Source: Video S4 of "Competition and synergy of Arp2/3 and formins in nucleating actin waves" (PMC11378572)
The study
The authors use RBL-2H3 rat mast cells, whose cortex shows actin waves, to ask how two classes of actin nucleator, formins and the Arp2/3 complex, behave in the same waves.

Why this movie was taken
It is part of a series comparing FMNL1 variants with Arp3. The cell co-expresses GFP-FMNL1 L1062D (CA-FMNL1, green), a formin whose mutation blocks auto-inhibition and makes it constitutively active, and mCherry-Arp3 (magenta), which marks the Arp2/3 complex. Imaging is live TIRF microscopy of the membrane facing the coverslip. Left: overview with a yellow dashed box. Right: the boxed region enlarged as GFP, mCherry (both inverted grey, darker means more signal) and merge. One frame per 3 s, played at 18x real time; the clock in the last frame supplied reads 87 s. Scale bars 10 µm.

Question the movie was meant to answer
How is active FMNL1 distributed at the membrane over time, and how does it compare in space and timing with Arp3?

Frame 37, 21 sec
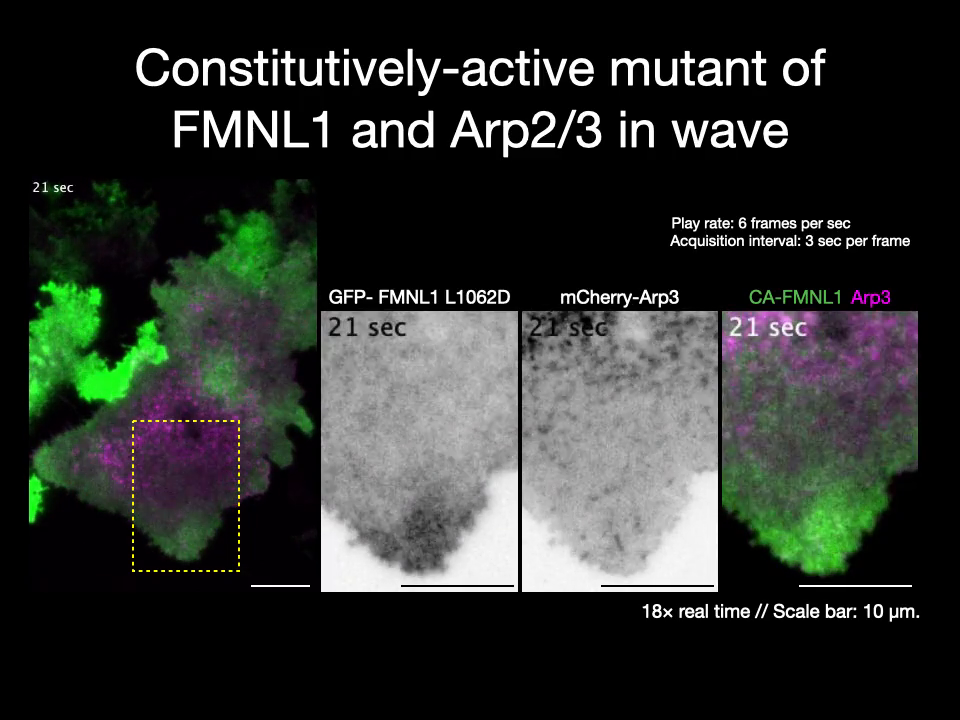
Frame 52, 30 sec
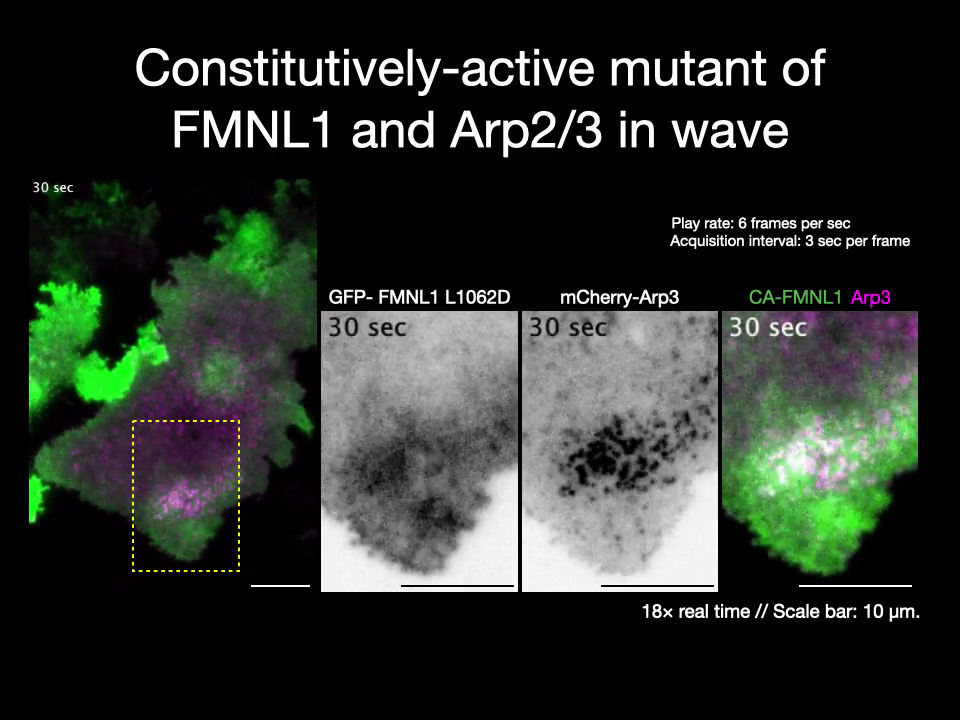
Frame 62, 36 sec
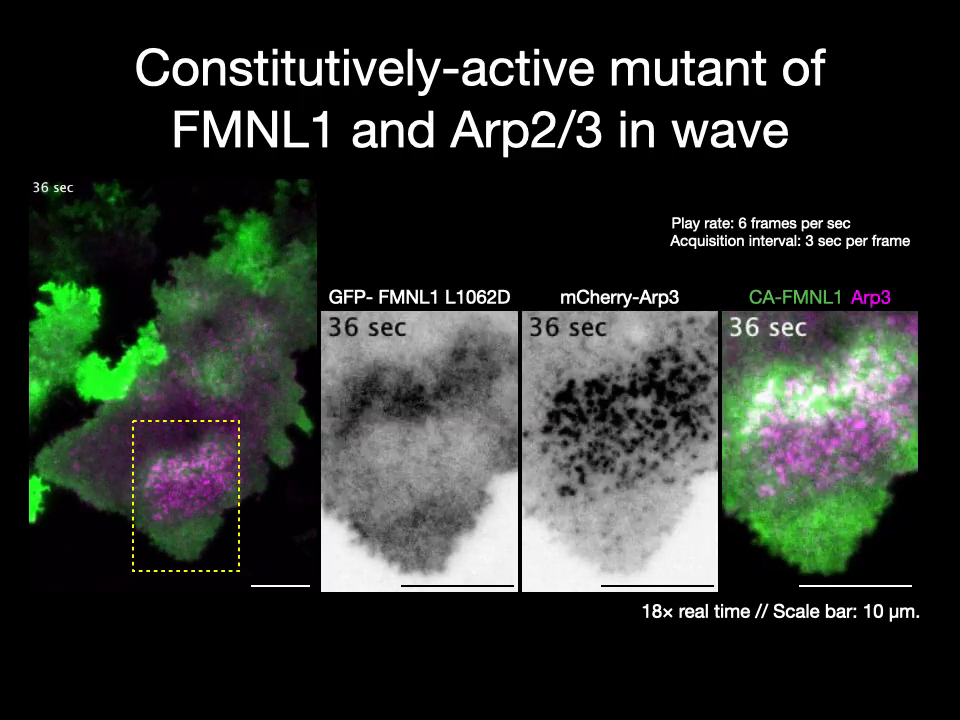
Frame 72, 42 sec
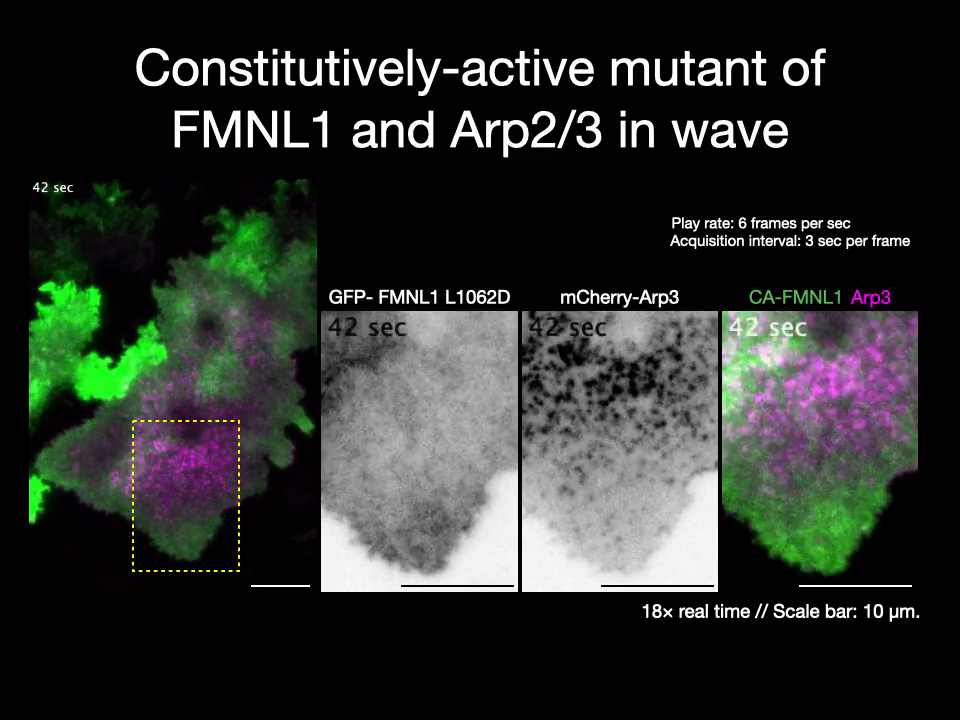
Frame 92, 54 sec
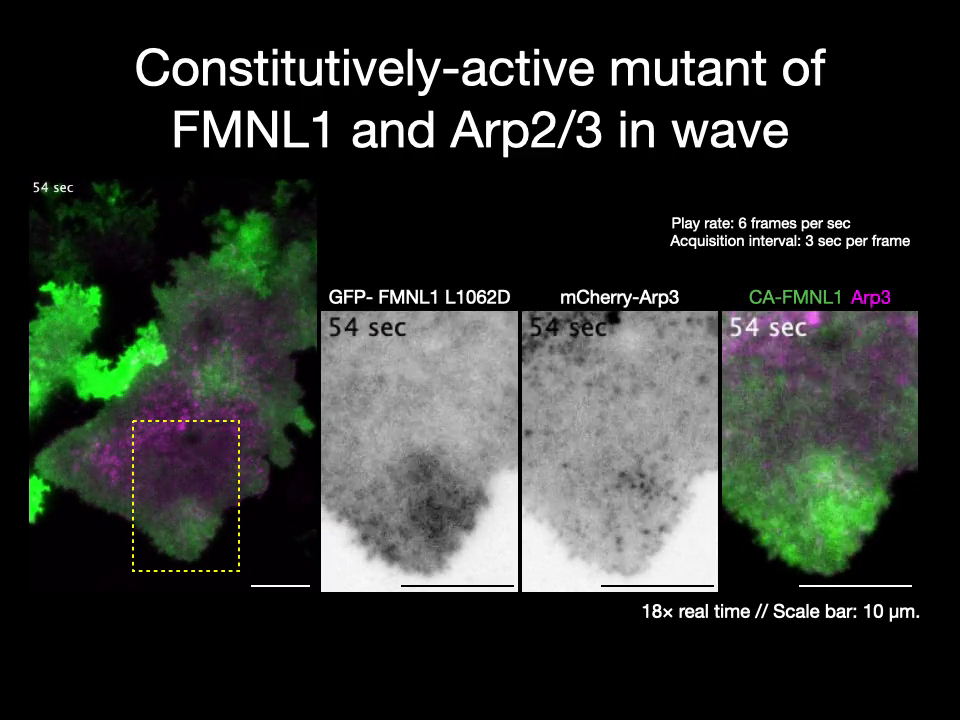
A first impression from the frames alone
FMNL1 clears from the middle of its zone, where Arp3 has risen, and not from the corner where it has been longest. Seen: in the second wave FMNL1 is dense in the corner by 21 s, but the cleared patch opens at 30-33 s farther in, where Arp3 became dense at 27-30 s. The corner keeps FMNL1 through 39 s with few Arp3 puncta. The third wave repeats this at 57-66 s. Inference: if FMNL1 left at a fixed age everywhere, the corner should clear first. The pattern therefore weakens uniform ageing as the explanation and favours a local off-signal tied to branched actin, or a spatial difference in the upstream GTPase cue.

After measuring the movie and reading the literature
Formin lingers at an Arp2/3-poor cell corner
In one mast cell, an active formin left the inner cortex within seconds of Arp2/3 arriving but stayed longer near a corner that gained little Arp2/3; movies of two other cells do not settle whether Arp2/3 or the upstream signal causes the difference.

Undecided first: what causes the difference. These movies have no cell with CA-FMNL1, a Cdc42 sensor and a membrane marker, and none with CA-FMNL1 under CK-666.

What is seen, in 1 cell and 2 of 2 complete waves: active FMNL1 sweeps inward from a corner and Arp3 puncta follow. At 3-5 um from the tip, where Arp3 hardly rises, FMNL1 arrives early and stays 11-20 s; at 7-12 um, where Arp3 rises strongly, it stays 6-9 s. One fixed lifetime everywhere is unlikely. The first reader's wording needs narrowing, though. In wave 2 the outermost 1-3 um reaches its own half level at 28.6-31.7 s, no later than the inner patch, and what remains there is mostly a raised baseline with a weak oscillation. FMNL1 also declines slowly where Arp3 does not rise.

Does Arp2/3 cause the clearing? Arp3 is poor at cell edges, so position and Arp3 are confounded. In this movie the link of Arp3 to FMNL1 duration is lost in the interior, and with distance removed is -0.37 in one wave and -0.09 in the other. Other movies conflict. In the WT FMNL1 cell, edges clear more slowly before and during CK-666 (ratio 1.7 and 2.0), which favours a cue other than Arp2/3. Yet in that cell Arp3 predicts half-fall after removing distance (-0.62 to -0.45), distance adds nothing once Arp3 is held, and CK-666 lengthens residence 1.4- to 1.8-fold, which favours Arp2/3. In the Cdc42-sensor cell the opposite holds: distance matters and Arp3 does not. In Video S2 the Arp3-poor edge clears nearly as fully as the interior. Slower edges thus appear in 2 of 3 measured movies, one cell each.

I lean towards a position-dependent Cdc42 cue with an Arp2/3 contribution (40%), over Arp2/3 as the main off-signal (35%) and a standing edge pool or imaging geometry (20%). Both options that the first reader named stay open.

The source paper already proposes delayed Arp2/3 antagonism through SHIP1 and notes Arp3-poor edges. Fig 2D shows this wave and Fig 1F a CA-FMNL1 edge band without Arp3, neither described in the text. Related work finds actin-dependent and actin-independent brakes on Cdc42. What remains new is small: position-resolved residence in one cell. Many CA-FMNL1 cells with a Cdc42 sensor and membrane marker, before and after CK-666, would decide it.

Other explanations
(a) Local off-signal carried by Arp2/3 (SHIP1 - Cdc42) as main cause: about 35%. For: the partial correlations in the WT FMNL1 cell and main-movie wave 2, CK-666 lengthening, and the paper's drug data. Against: interior duration independent of Arp3 in the main movie; partial -0.09 for FWHM in wave 3; none for Cdc42; correlation nearly as strong when Arp3 was cut about fivefold, as if Arp3 reports a shared state; S2 edge lost 0.75 of its excess in 8 s vs 0.83 inside with Arp3 rise 23 vs 79. (b) Standing CA-FMNL1 edge pool or TIRF/edge geometry: about 20% as main cause. For: high mean, low amplitude, edge bands in Figs 1F and 2D. Against: 38-81 grey-level wave rises at 3-5 um from the tip. No membrane marker. (c) One fixed lifetime everywhere: under 5%; FWHM 15-20 vs 6-9 s in one wave, though tip half-off times early in wave 2 are the one datum in its direction. (d) Display, loop or splice artefact: not the cause; only the first 30 unique frames were used.

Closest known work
Nearest, opened: PMC11378572 (source) - same cell type, proteins and off-signal (Arp2/3-SHIP1-Cdc42), and Arp3-poor edges; it reports ROI amplitude and period. Left as new: only the position-resolved residence in one CA-FMNL1 cell. PMC8595684, opened (passages): in a chemotactic cell system latrunculin raises Cdc42 responses and slightly slows first attenuation, while other major negative signals are F-actin independent; same two-signal logic, no formin and no edge map. Abstract only: PMC11259211, fission yeast, branched-actin endocytosis removes Pak1 negative feedback on Cdc42; PMC5762918, curvature-driven waves in immune cells.

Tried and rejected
My first draft called the observation confirmed and gave the Cdc42-cue reading 65%; block-bootstrapped and partial tests and the tip half-off times did not bear that out, so both were lowered. Edge-distance bins mixed tip and sides. Single-harmonic phase is unusable in the corner. Boxes touched by a moving edge were dropped; edge half-fall before drug then fell from 8.4 s (0-2 um) to 5.7 s (0-3 um; bins differ too). Video S2 edge: no clear retention.

